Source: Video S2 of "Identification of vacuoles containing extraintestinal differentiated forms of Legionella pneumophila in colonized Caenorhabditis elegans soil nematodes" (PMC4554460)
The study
The authors feed live L. pneumophila, the bacterium that causes Legionnaires' disease, to C. elegans and use live DIC imaging and electron microscopy to examine where the bacteria are in the worm and what form they take. Earlier work had reported the bacteria only in the intestinal lumen.

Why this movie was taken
It is part of the basic description of worms fed the bacteria. It shows a live wild-type (N2) nematode, anaesthetised with levamisole on an agarose pad, fed L. pneumophila strain Lp02 and filmed 6 days postinfection. Single-panel DIC (transmitted light, grey); no fluorescent marker. Printed labels name the gonad (centre) and the intestinal lumen (right); a white arrow marks a spot in the gonad chosen by the authors. The printed scale bar is 5 µm. Frame interval and duration are not stated.

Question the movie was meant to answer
What is present at the arrowed spot in the gonad, does anything there move, and how does it compare in size and shape with the bacteria in the intestinal lumen?

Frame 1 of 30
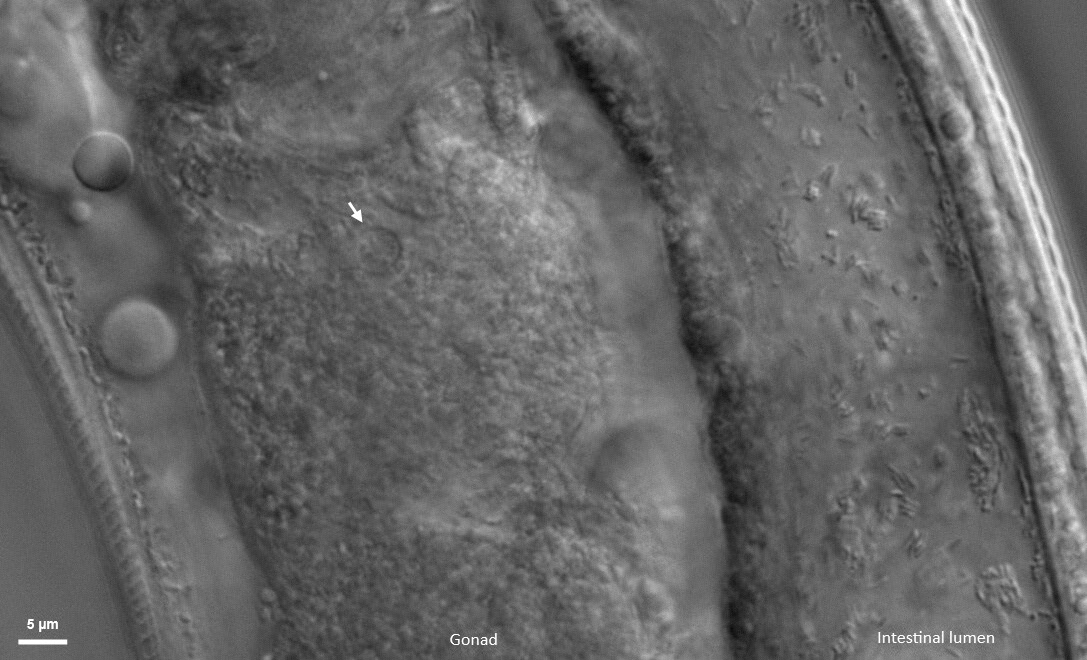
Two compartments of an adult hermaphrodite lie side by side here. The intestine is a tube of single-layered epithelial cells whose apical microvilli face the lumen. The pharynx normally grinds food bacteria before they arrive, so intact cells in the gut have escaped grinding. The gonad is a separate tube enclosed by somatic sheath cells and basement membrane, where germ cells become oocytes and take up yolk from the body cavity. Bacteria would have to cross several barriers to get from one to the other, so the test is whether the arrowed gonad structure holds anything resembling the luminal bacteria.

After six days of feeding, the gut is probably colonised. Whole rods, roughly 1.5–2 µm long, lie singly and in side-by-side clusters in a lumen about 20 µm wide, which looks distended, with only a thin granular wall toward the gonad. The gonad is coarsely granular, without an orderly row of oocytes and clear nuclei in this plane; age, infection or focal plane could explain that. The smooth spheres in the body cavity beside it are probably lipid or yolk. The arrow marks a round, thin-rimmed body about 4 µm across, wider than a luminal rod is long. Its interior holds a few faint dots of about half a micrometre, smaller and rounder than the luminal rods. It could be a vacuole holding bacteria or host granules, or a germ-cell nucleus; whether the dots move will help to decide.

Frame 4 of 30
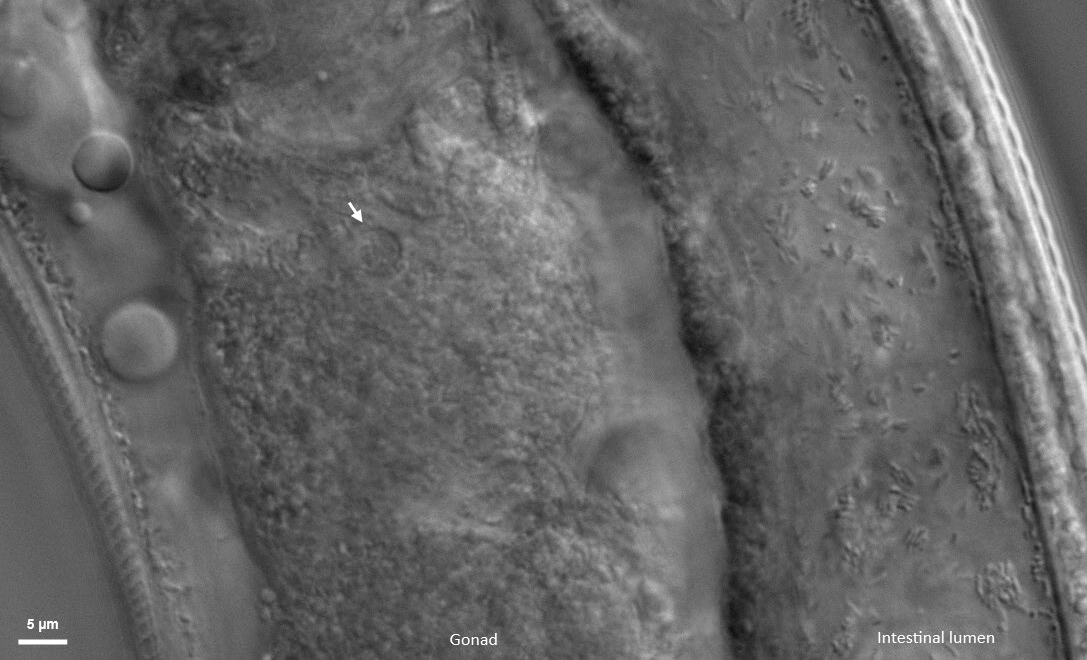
The arrowed gonad compartment holds small bodies that move. Its rim keeps its place and size, but inside it several dots, each about half a micrometre across, change position in every frame, while the gonad granules around the rim hardly change. A focus shift would alter those granules too, so the change lies within the compartment. A germ-cell nucleus would not be expected to churn like this, whereas loose particles in a fluid-filled vacuole would. The dots are rounder and shorter than the luminal rods. They could be coccoid bacteria or host granules, and Brownian motion could drive them.

The luminal bacteria also turn and jostle, and they are not simply sitting still. Rods and clusters shift together along the gut axis by about 0.3 µm one way and then about 0.7–0.8 µm back, while the intestinal wall and the bacteria lining it stay put. That shared step means the fluid was briefly displaced, probably by a small pressure change. A lone rod near the outer intestinal wall first lies side-on, then looks shorter as if turning partly end-on. The side-by-side clusters keep their outlines, so their members are probably held by contact or by viscous material. Legionella can be flagellated, but no rod makes a clear directed run, although the unknown frame interval could hide one.

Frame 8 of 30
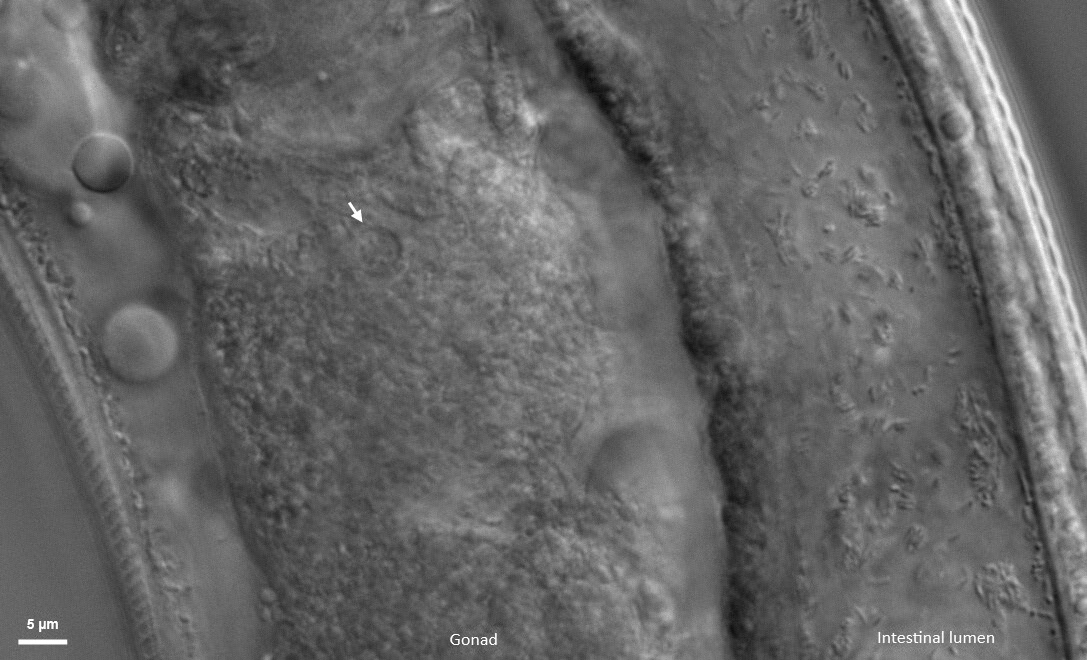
The small bodies in the arrowed gonad compartment stir more actively in this interval. About five at a time are in focus, and they change position and grouping from frame to frame, with the interior changing up to five times as much as the surrounding gonad. The rim and the granules just outside stay fixed, so this is movement of contents inside a stable compartment. The bodies have no lasting pattern, as expected of loose particles in fluid. None has the long profile of a luminal rod.

The luminal Legionella jostle while the fluid rocks gently beneath them. They move together by up to about 0.5 µm one way and about 0.3 µm back along the gut axis, then almost stop, so the net shift is small. Gut contents in this levamisole-treated worm are therefore not perfectly still, though what drives the rocking is not visible. Near the outer intestinal wall, a single short rod gives way to a closely spaced pair with another rod beside it, and lower down a lone rod that looked short swings into a longer oblique profile. These changes are too quick and too local to read as division; cells are turning or crossing the thin focal plane. The packed clusters keep their outlines while individual members shift slightly.

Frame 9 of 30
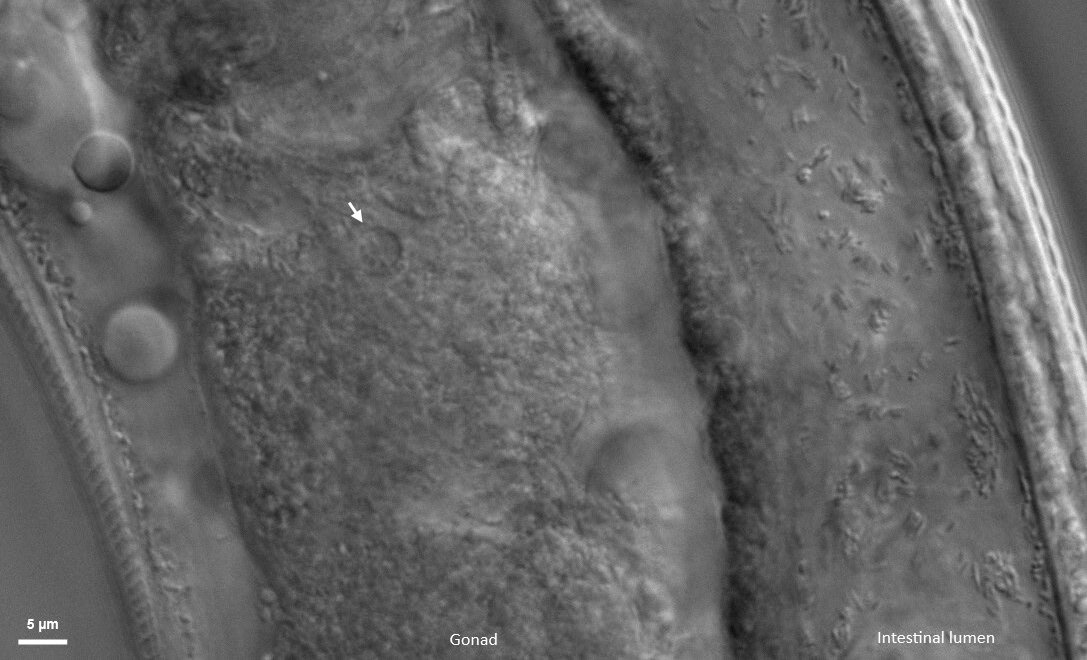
The luminal contents now move together much farther than before. Lone rods, packed clusters and a small round particle among them all shift the same way along the gut axis, by about 1.4–1.5 µm in mid-lumen and about 1.1 µm nearer the outer wall, while the intestinal wall, the bacteria lining it and the gonad stay in place. Brownian motion or independent swimming would scatter them, so the fluid carrying them has been displaced, probably by a small pressure change from residual muscle activity elsewhere in the worm. The slower movement near the wall is the shear expected of viscous fluid pushed along a tube. The large cluster by the outer wall keeps its outline as it moves, which supports its members being held together. Lone rods still tilt on top of the drift, and one near that wall now looks shorter and more dot-like.

The arrowed gonad compartment does not follow this movement; its rim stays where it was. The small bodies inside it keep changing position, no faster than when the gut was quiet, so their motion has its own source within the compartment and is not passed on from the gut.

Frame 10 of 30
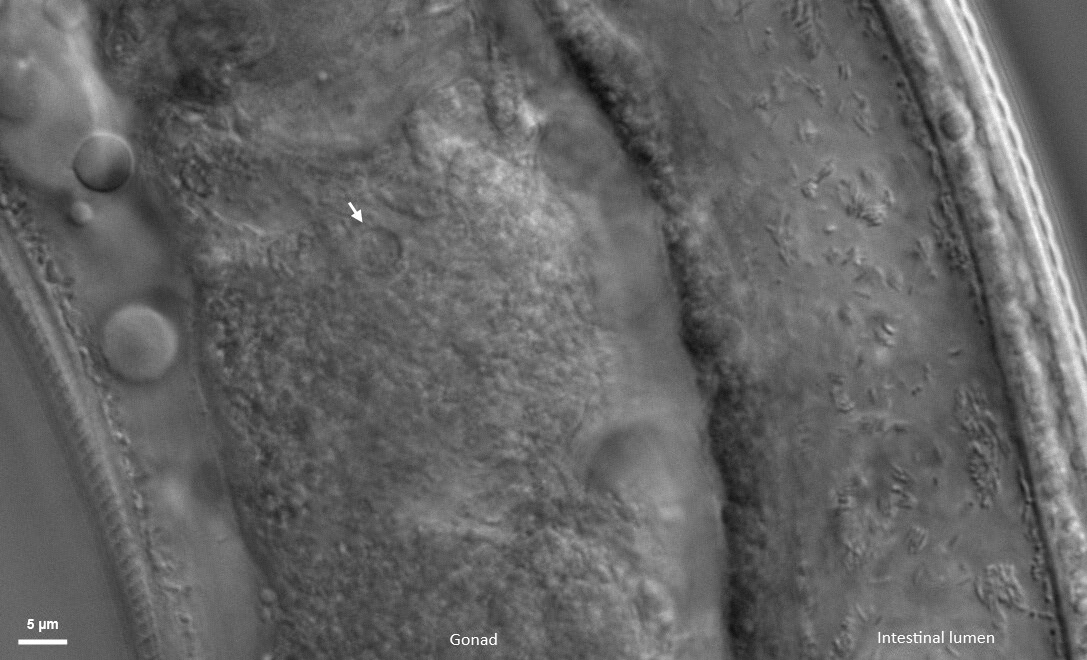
The gut fluid springs back. Having just moved one way, the luminal contents now return along the gut axis by about the same distance: 1.4–1.6 µm in mid-lumen and 1.1–1.2 µm for the large cluster and rods nearer the outer wall. Clusters end within roughly 0.2 µm of where they were before the first push, so the fluid is sloshing, not flowing through. A brief pressure change that reverses, such as a weak contraction relaxing or a stretched gut wall recoiling, would do this, but the cause is not visible. Bacteria lined along the outer wall hardly move in either direction; they could be adherent or sitting in the slowest layer. Independent swimming would not produce this shared, reversible pattern. A small mid-lumen cluster changes appearance as its rods turn, yet the large cluster by the outer wall stays together through both strokes.

The intestinal wall and gonad stay put. In the arrowed compartment the small bodies continue to shift about behind a fixed rim; one lies clearly separate from the others as a round dot of about half a micrometre. No rod-length profile is seen among them.

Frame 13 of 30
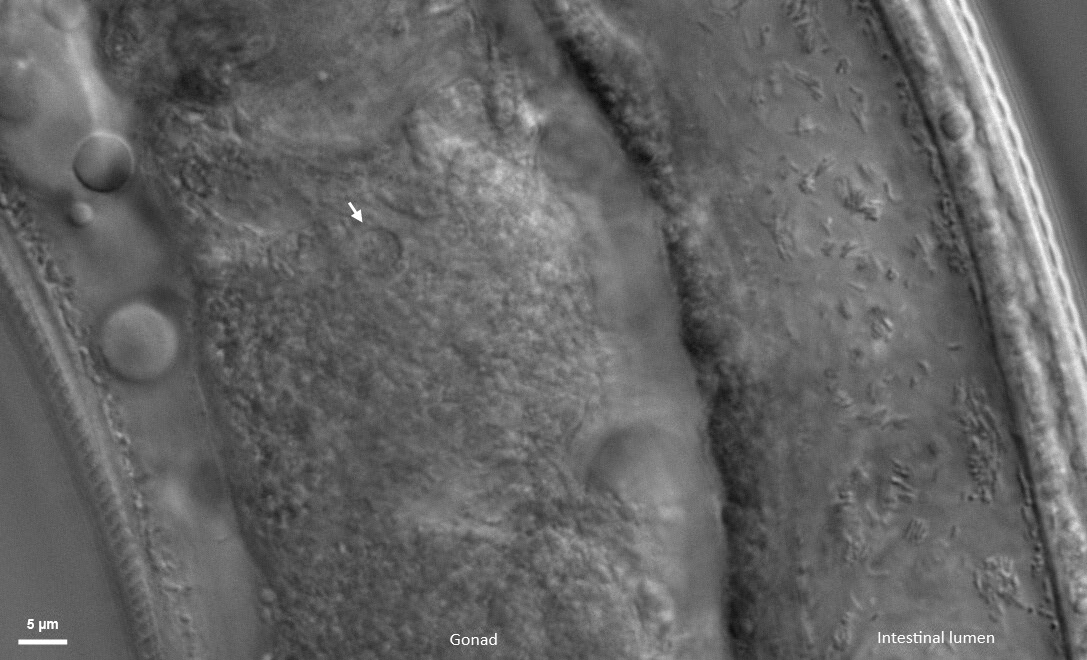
The slosh in the gut dies away. The luminal contents reverse once more, making a smaller joint shift along the gut axis of about 0.5–0.6 µm in mid-lumen and about 0.4 µm nearer the outer wall, then nearly stop. Strokes of opposite sign and decreasing size suggest a brief disturbance settling, and do not look like one-way pumping. Bacteria this small have no useful inertia in fluid, so each reversal must come from a reversed pressure difference, probably from muscle activity or elastic recoil of gut and body wall.

With drift nearly gone, local jostling is again the main motion in the lumen. A mid-lumen cluster now shows several rods packed side by side, probably because it turned, while the large cluster near the outer wall holds together.

In the arrowed gonad compartment the small round bodies keep moving although the gut has come to rest. Several dots can be picked out at once and their arrangement changes between frames, while the rim and the neighbouring gonad granules stay fixed. Contents that keep moving without any external flow fit particles diffusing or moving by themselves in a fluid-filled vacuole.

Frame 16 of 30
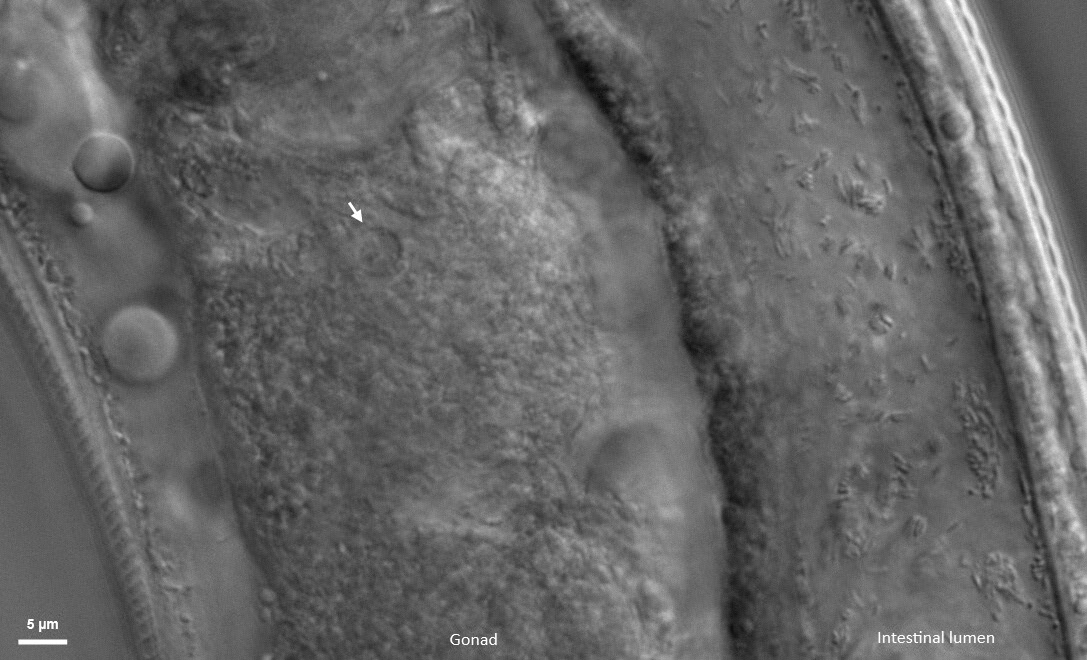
The gut contents rock gently instead of resting fully. They move together along the gut axis by about 0.3 µm, back by about 0.3 µm and then about 0.5 µm in the first direction, while the intestinal wall and the bacteria lining it stay in place. Weak pressure changes therefore continue after the larger slosh, with a small net displacement of under half a micrometre.

Rods still turn freely on top of this. The compact cluster that showed several parallel rods has become a rounder group with fewer distinct ones, which fits turning better than a change in cell number. The large cluster by the wall remains cohesive.

In the arrowed gonad compartment, small round bodies continue to change position behind a rim that does not move. One dot lingers on the side of the compartment away from the gut, making short excursions, while others come and go from focus elsewhere inside. This suggests that some contents have less freedom than others, perhaps by lying against the membrane or against each other. The granules outside scarcely change, so the movement is confined to the compartment.

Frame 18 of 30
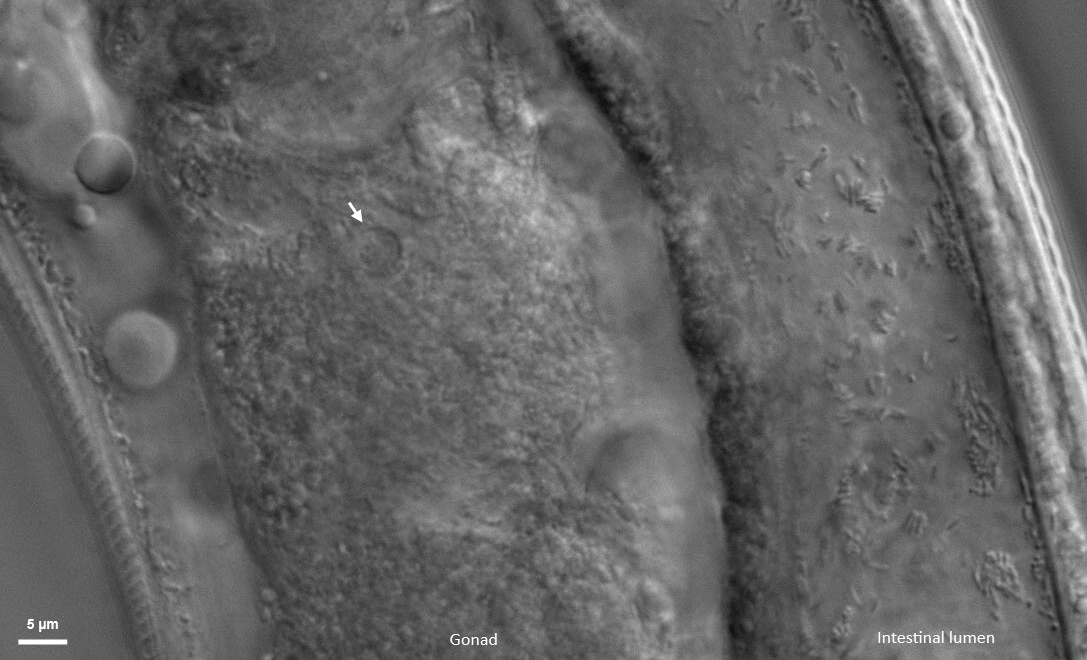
The body cavity fluid shifts while the gut contents are almost at rest. Late in this interval the large lipid- or yolk-like sphere beside the gonad slides about half a micrometre along the body axis. A smaller sphere moves about 0.3–0.4 µm, and the blurred material farther along shifts the same way, while the gonad edge hardly moves. This shows that the spheres are free in the pseudocoelom; a small pressure change, probably from weak residual body-wall muscle activity, could displace them. The luminal clusters make a slight joint shift of about 0.2 µm beforehand but do not follow the slide, so the disturbance does not visibly reach the gut.

In the lumen, the compact lower cluster shows parallel rods again after looking rounder, which fits turning and not a gain or loss of cells. The larger clusters keep their outlines.

The arrowed gonad compartment stays put as the cavity fluid moves, so it is held within gonad tissue. The small bodies inside it go on changing places at about the same pace as before, neither carried along by nor responding to the fluid outside. Their motion therefore arises within the compartment.

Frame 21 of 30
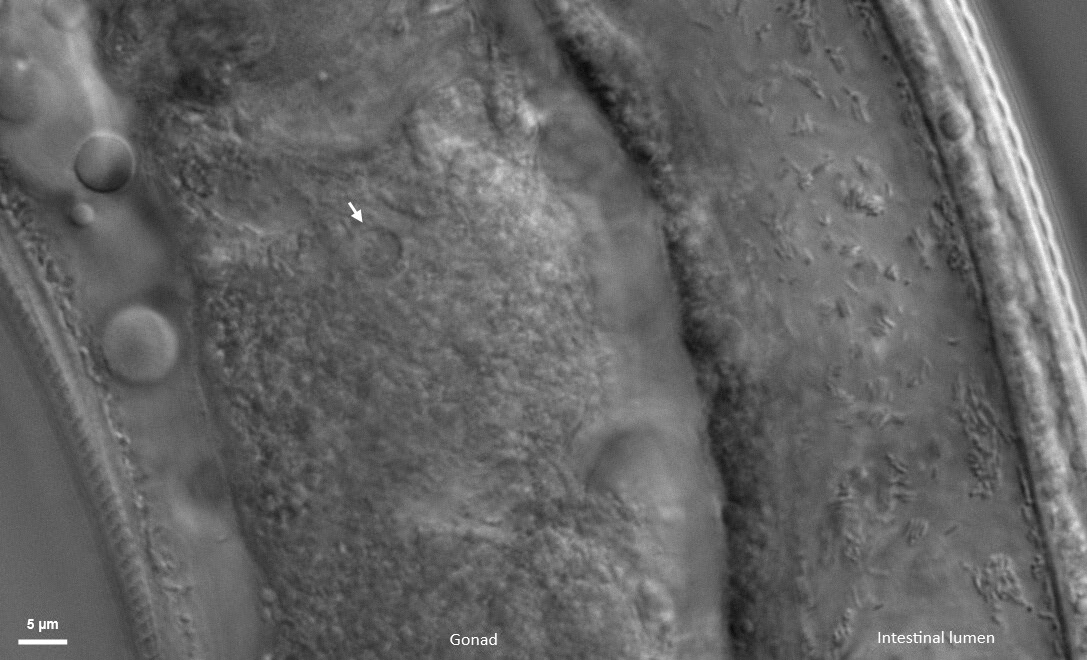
The body-cavity fluid flows back. The large sphere beside the gonad first holds nearly still, then returns by about 0.4 µm along the body axis, undoing most of its earlier slide; a smaller sphere goes back about half as far and the blurred material farther along follows. The displacement was thus reversible, as expected if a contraction or pressure change had relaxed. Meanwhile the gut contents move the other way, by about 0.2 and then 0.4 µm in mid-lumen and somewhat less for the large cluster against the outer wall. Nearby tissue stays put, so this is fluid displacement in both compartments. A weak contraction elsewhere could move both at once, although the link is a guess.

Luminal rods keep tumbling: the compact upper cluster looks rounder, with fewer distinct rods.

The arrowed gonad compartment follows neither movement. Its rim persists, and the small round bodies inside keep changing arrangement, with a distinct dot still on the side away from the gut. The interior is changing more than three times as much as the surrounding gonad, so its contents are still mobile.

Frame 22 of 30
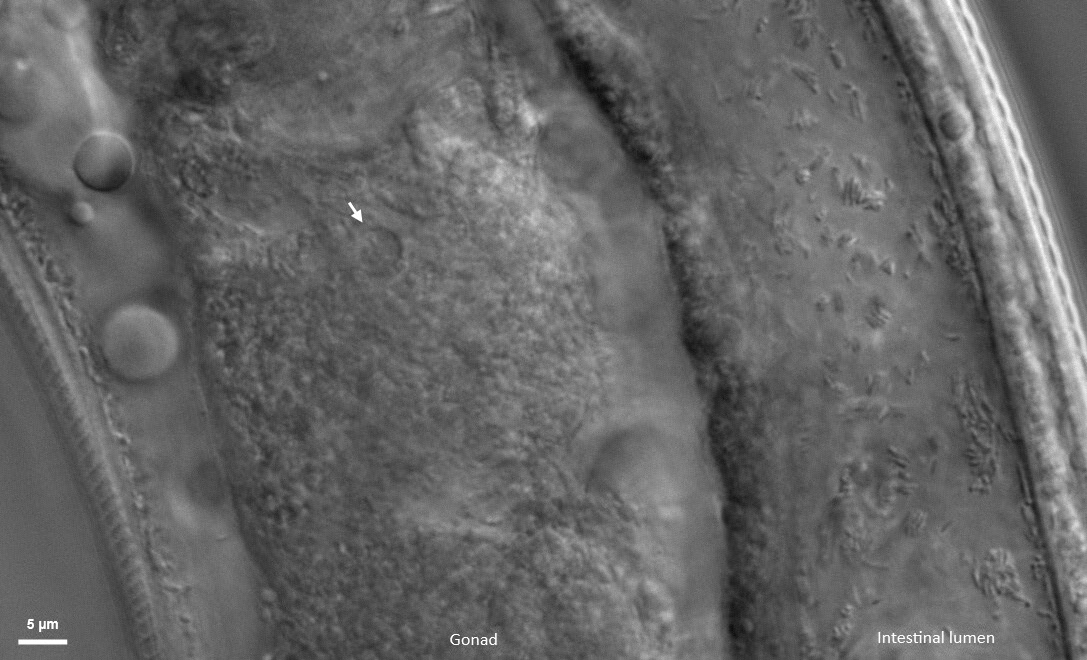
The gut fluid reverses. Having just crept one way, the luminal contents now move together back along the intestine, by about 0.7 µm in mid-lumen and 0.5–0.6 µm for the large clusters nearer the outer wall, while the intestinal wall stays put. The faster middle repeats the shear seen earlier, as expected of viscous fluid pushed through a tube by a small pressure difference, probably from weak muscle activity. In the body cavity, the spheres creep on by less than 0.2 µm, now the same way as the gut contents, so the opposed movement last time need not reflect a fixed coupling.

As it drifts, the compact upper cluster shows parallel rods again and the lower one blurs, which supports turning and not a gain or loss of cells.

The arrowed gonad compartment takes no part in the flow. Its rim persists, and the small bodies inside still shift, if anything a little less than in most intervals; a dark round dot remains near the side away from the gut, slightly displaced from its last position. Contents that move even when the compartment itself does not must be loose within it.

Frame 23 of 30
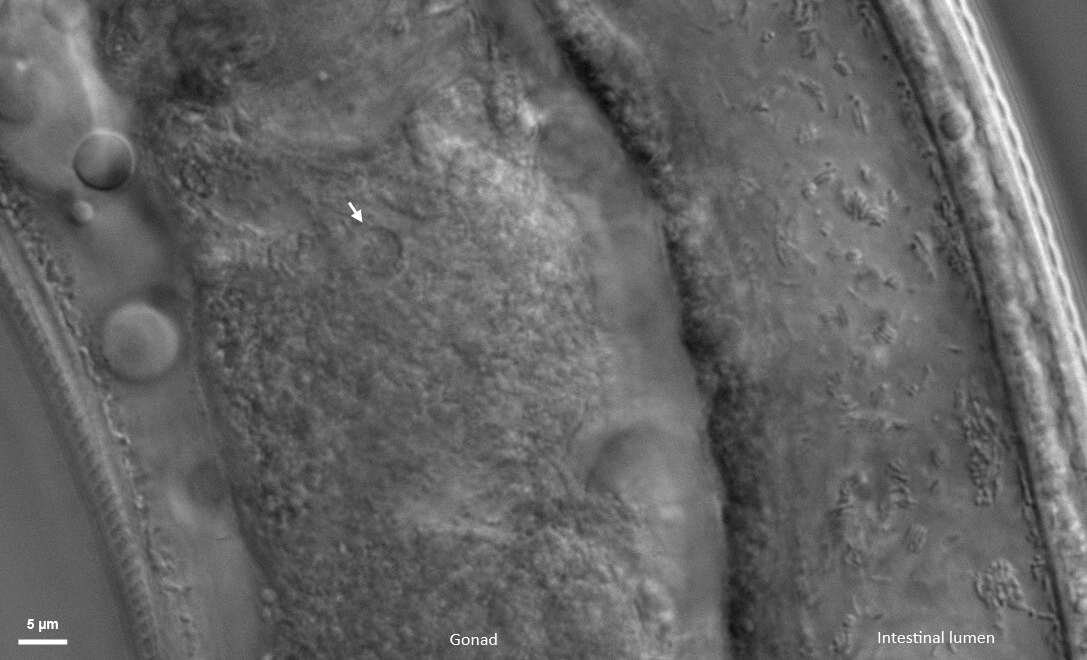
The gut fluid reverses again, with a stronger stroke. Mid-lumen clusters travel about 1.4–1.65 µm along the gut axis, opposite to their last movement and well past where they had been, while the large clusters and lone rods nearer the outer wall go about 1.2–1.3 µm. Bacteria lined against that wall still do not move, so the slow layer is thin, and those cells may be adherent. The large cluster keeps its outline while being carried, so it is held together but not fixed to the gut wall. A reversing pressure difference is pushing the fluid to and fro; its source is not visible. The body-cavity spheres creep only about 0.1 µm, which weakens the idea that one contraction always drives both fluids.

A blurred cluster near the outer wall becomes a sharp group of parallel rods as it drifts, probably by turning into the focal plane and not by growing.

The arrowed gonad compartment stays in place through this stroke. Inside it, small round bodies are again visible and have changed position since the previous frame, at a pace unrelated to the gut's movement. No rod-length profile like those of the luminal bacteria is seen among them.

